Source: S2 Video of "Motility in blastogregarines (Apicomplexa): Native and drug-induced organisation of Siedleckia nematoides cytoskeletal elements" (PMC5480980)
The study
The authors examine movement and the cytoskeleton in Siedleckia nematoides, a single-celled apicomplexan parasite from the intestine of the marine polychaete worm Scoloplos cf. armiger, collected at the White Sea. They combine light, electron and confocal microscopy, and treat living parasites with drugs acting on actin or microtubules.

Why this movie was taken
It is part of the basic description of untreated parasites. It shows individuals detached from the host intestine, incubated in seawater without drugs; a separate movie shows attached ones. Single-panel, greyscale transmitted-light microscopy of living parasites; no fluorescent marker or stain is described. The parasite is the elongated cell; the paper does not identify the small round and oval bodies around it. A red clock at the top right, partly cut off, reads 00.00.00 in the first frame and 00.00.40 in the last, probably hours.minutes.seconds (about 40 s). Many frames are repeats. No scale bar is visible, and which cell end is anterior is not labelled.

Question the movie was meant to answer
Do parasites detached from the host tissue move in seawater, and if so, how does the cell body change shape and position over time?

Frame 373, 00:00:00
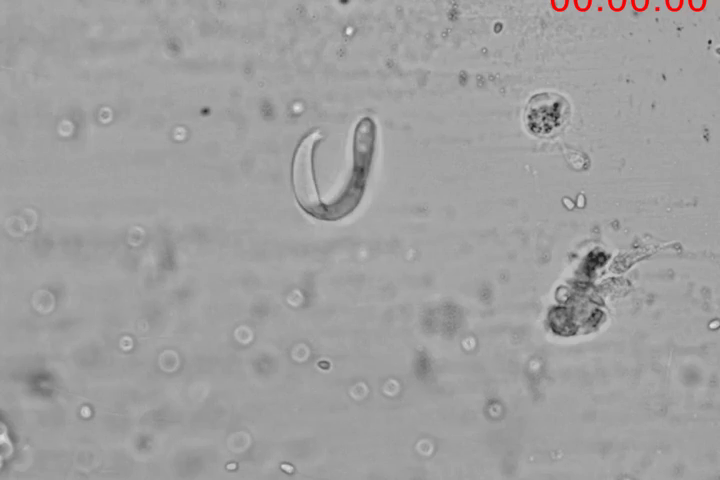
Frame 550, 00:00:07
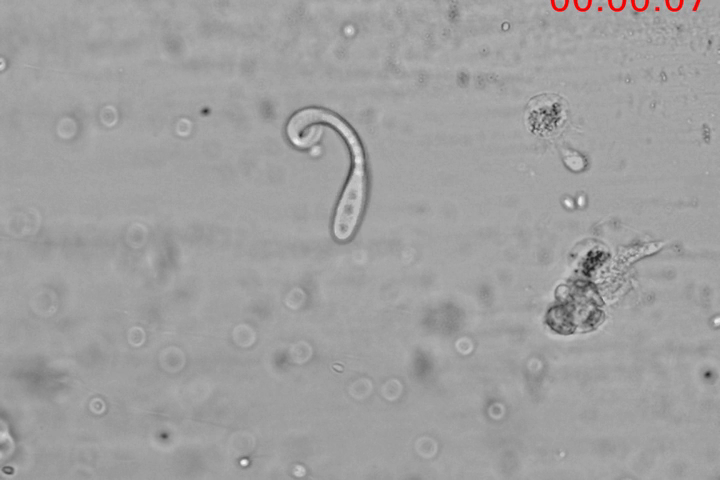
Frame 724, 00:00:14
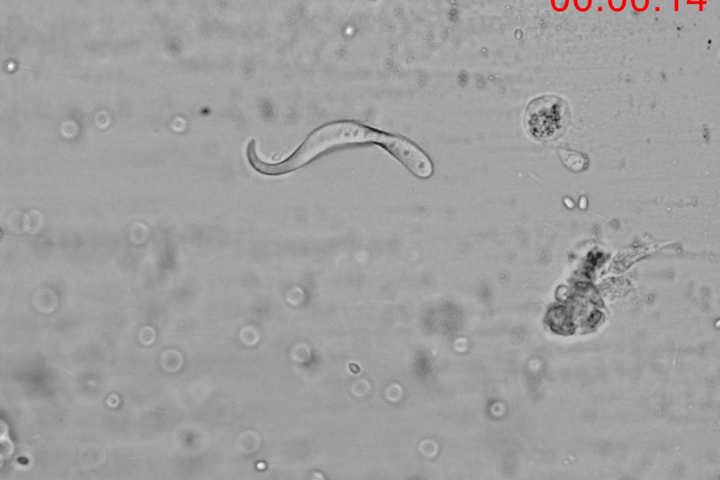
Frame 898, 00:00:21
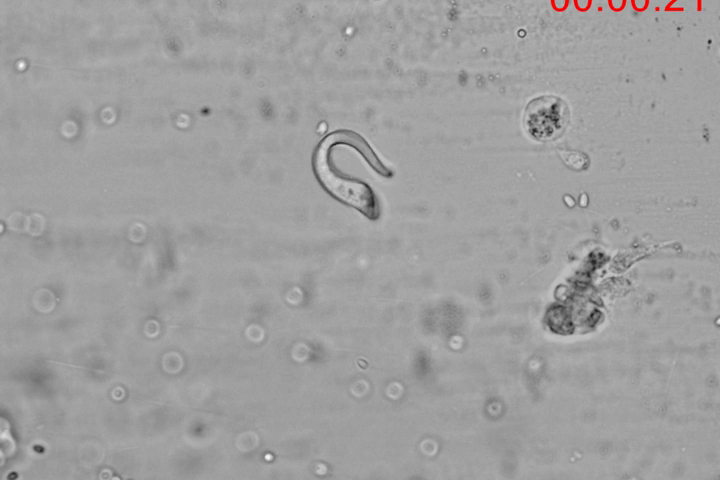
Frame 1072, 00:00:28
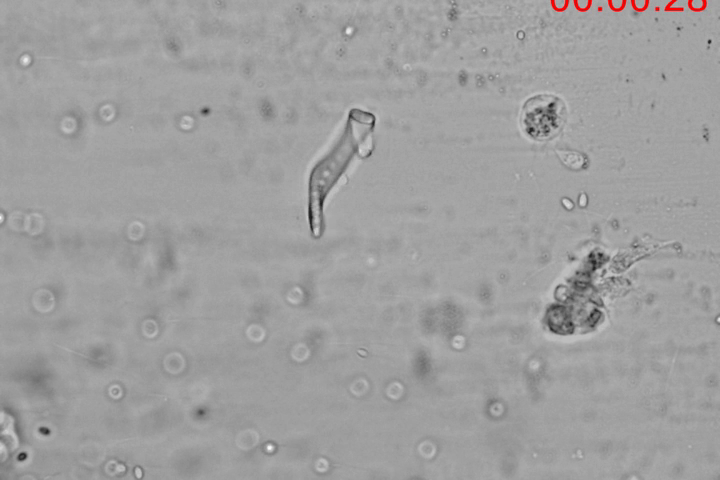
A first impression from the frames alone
The waist may join two flattened regions set about a quarter turn apart, rather than form by fresh local twisting each time. Seen: the apparent widths of the two regions often alternate. When mid-body is broad the blunt third is narrow (frames 596, 1032, 1072, 1191, 1246, 1270). When the blunt third is broad, the part ahead of it is narrow (477, 550, 953, 1112, 1151). The margins meet at roughly the same place along the body, and the second cell also shows a narrow neck ahead of a club-shaped blunt end at 358. Inference: the cell may carry a preferred quarter twist there, so that rolling the whole cell swaps which part is seen edge-on. The notes read the same changes as repeated active twisting. Smooth outlines at 675 and 1310 show the junction can be undone or hidden, so a rigid twist does not fit. A guess: because blastogregarines are described as multinucleate and forming gametes toward the rear, the site could also mark a developmentally distinct posterior region.

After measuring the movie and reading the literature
One swimming parasite often shows a quarter-turn twist
In one flat, ribbon-like parasite swimming free, the rear third and the middle take turns looking wide and narrow, as expected if the body is usually twisted by about a quarter turn between them while it rolls, but whether the cell holds that twist or makes it anew each time was not tested.

The tests that would settle the idea, handedness of the twist and three-dimensional shape, cannot be run on this single-plane movie. What follows concerns one cell.

Siedleckia is flattened, so its outline depends on which side faces the camera. In the second recording the blunt end, posterior according to Fig 1H, looks broad when the mid-body looks thin, and the reverse. Tracing the margins gave 197 usable distinct frames. The two widths correlate at about -0.74, in both halves of the recording; 154 of 197 frames show the swap. Against this, the value falls to -0.42 with no exclusions and is +0.15 in folded frames, and cruder masks gave about -0.10.

The quarter-turn reading is partly supported. A smooth local twist describes the widths better than no twist, an even twist or an abrupt step (0.81 against 0.43, 0.74 and 0.66 on held-out levels), although its settings were chosen on the same frames. Fitted frame by frame, the twist has a median of 101 degrees; 117 of 197 frames lie at 60-120 and 10 below 30. It is not constant: its spread is nearer a simulated random twist than a rigid one, and letting it vary improves the fit. The waist wanders between 39 and 103 px from the tip, as the edge-on point of a rolling twisted body would, but not as a fixed joint would.

So a near-quarter twist is usually present. Whether the cell holds it or remakes it is open. Left and right twists look alike in width, so repeated active twisting of similar size remains a serious rival. Storage in the cortex and a developmental border are untested guesses.

It does not generalise yet. In the first recording the upper cell shows no swap (+0.04, 38 frames); the lower cell is necked in some frames and uniformly broad or narrow in others, judged by eye. No other movie was measured. An attached cell in S1 shows recurring narrow nodes, which periodic beating could also produce.

The source paper already shows twisted cells (Fig 1F, 1I), the same three silhouettes (Fig 1H), and reports twisting motility, a more rigid last third and slightly helical microtubules. Selenidium is described as flattened, rolling and helically twisting. What is left as new is a measurement: in one cell, much of the waist's coming and going can be explained by rolling of an already twisted, flexible body. Fast volumetric imaging of several cells would decide it.

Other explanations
1. Active twisting remade each time at a similar size: about 30%. For: real variation in twist (SD 38 degrees, better fit when free), near-flat frames around 676-682, 766-784, 1048-1051 and 1207-1210, and the paper's word 'twisting'. Against: random amplitude would give about -0.15, not -0.74. Alternating left and right twists cannot be excluded.
2. Rigid quarter-turn hinge at a fixed point: about 3%. For: size near a quarter turn. Against: waist wanders, abrupt model fits worse, 10 of 197 frames nearly flat.
3. Peristaltic transfer of volume: about 8%. It would also give a ring and negative correlation and was not separately modelled. Against: body described and imaged as flattened; margins cross at the waist.
4. Artefact of tracing or frame choice: about 5%. For: the effect shrinks to -0.42 without exclusions and vanishes in folded frames. Against: alternation is visible by eye in sharp frames.
5. Shared anatomical joint or developmental border: not supported. Upper cell of the first recording: +0.04 at this separation, n=38 frames. Lower cell, by eye: uniformly broad 202-208, uniformly narrow 340-346, necked 157-166 and 352-370; its numerical trace gave positive correlations (+0.33 to +0.64) but was contaminated by debris and folds.

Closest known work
Nearest: PMC5480980 (source, opened in passages). Same species and movie; already shows twisted cells and twisting motility, a stiffer last third and slightly helical microtubules. Left as new: the measured width swap in 1 cell, its fitted size and position, and rolling as a reason why the waist comes and goes.
PMC5669490 (opened in passages): Selenidium archigregarines; S. hollandei extremely flattened with rapid rolling; S. fallax coiling with 'some helical twisting', anterior end at the spiral's centre, isolated cells often remaining coiled. Differs: another genus, no localised posterior twist measured.
PMC11500723 (not opened): archigregarine phylogenomics, search opening only.
Searches in checks found no other Siedleckia motility paper; older literature is outside this collection, so absence is weak evidence.

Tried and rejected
Widths from a background-difference mask: halos and folds dominate (rho about -0.10); replaced by edge tracing. Smooth outlines as proof of untwisting: 643, 1057 and 1300 fit a twist of 101-124 degrees seen obliquely, but 676 fits about 0 and 1309 about 56. Numerical fit of the lower cell, first recording: contaminated. Zooms on an S9 cell cut off part of its blunt region. Handedness and volume reconstruction: not possible from one focal plane. S1 width measurement: not done.

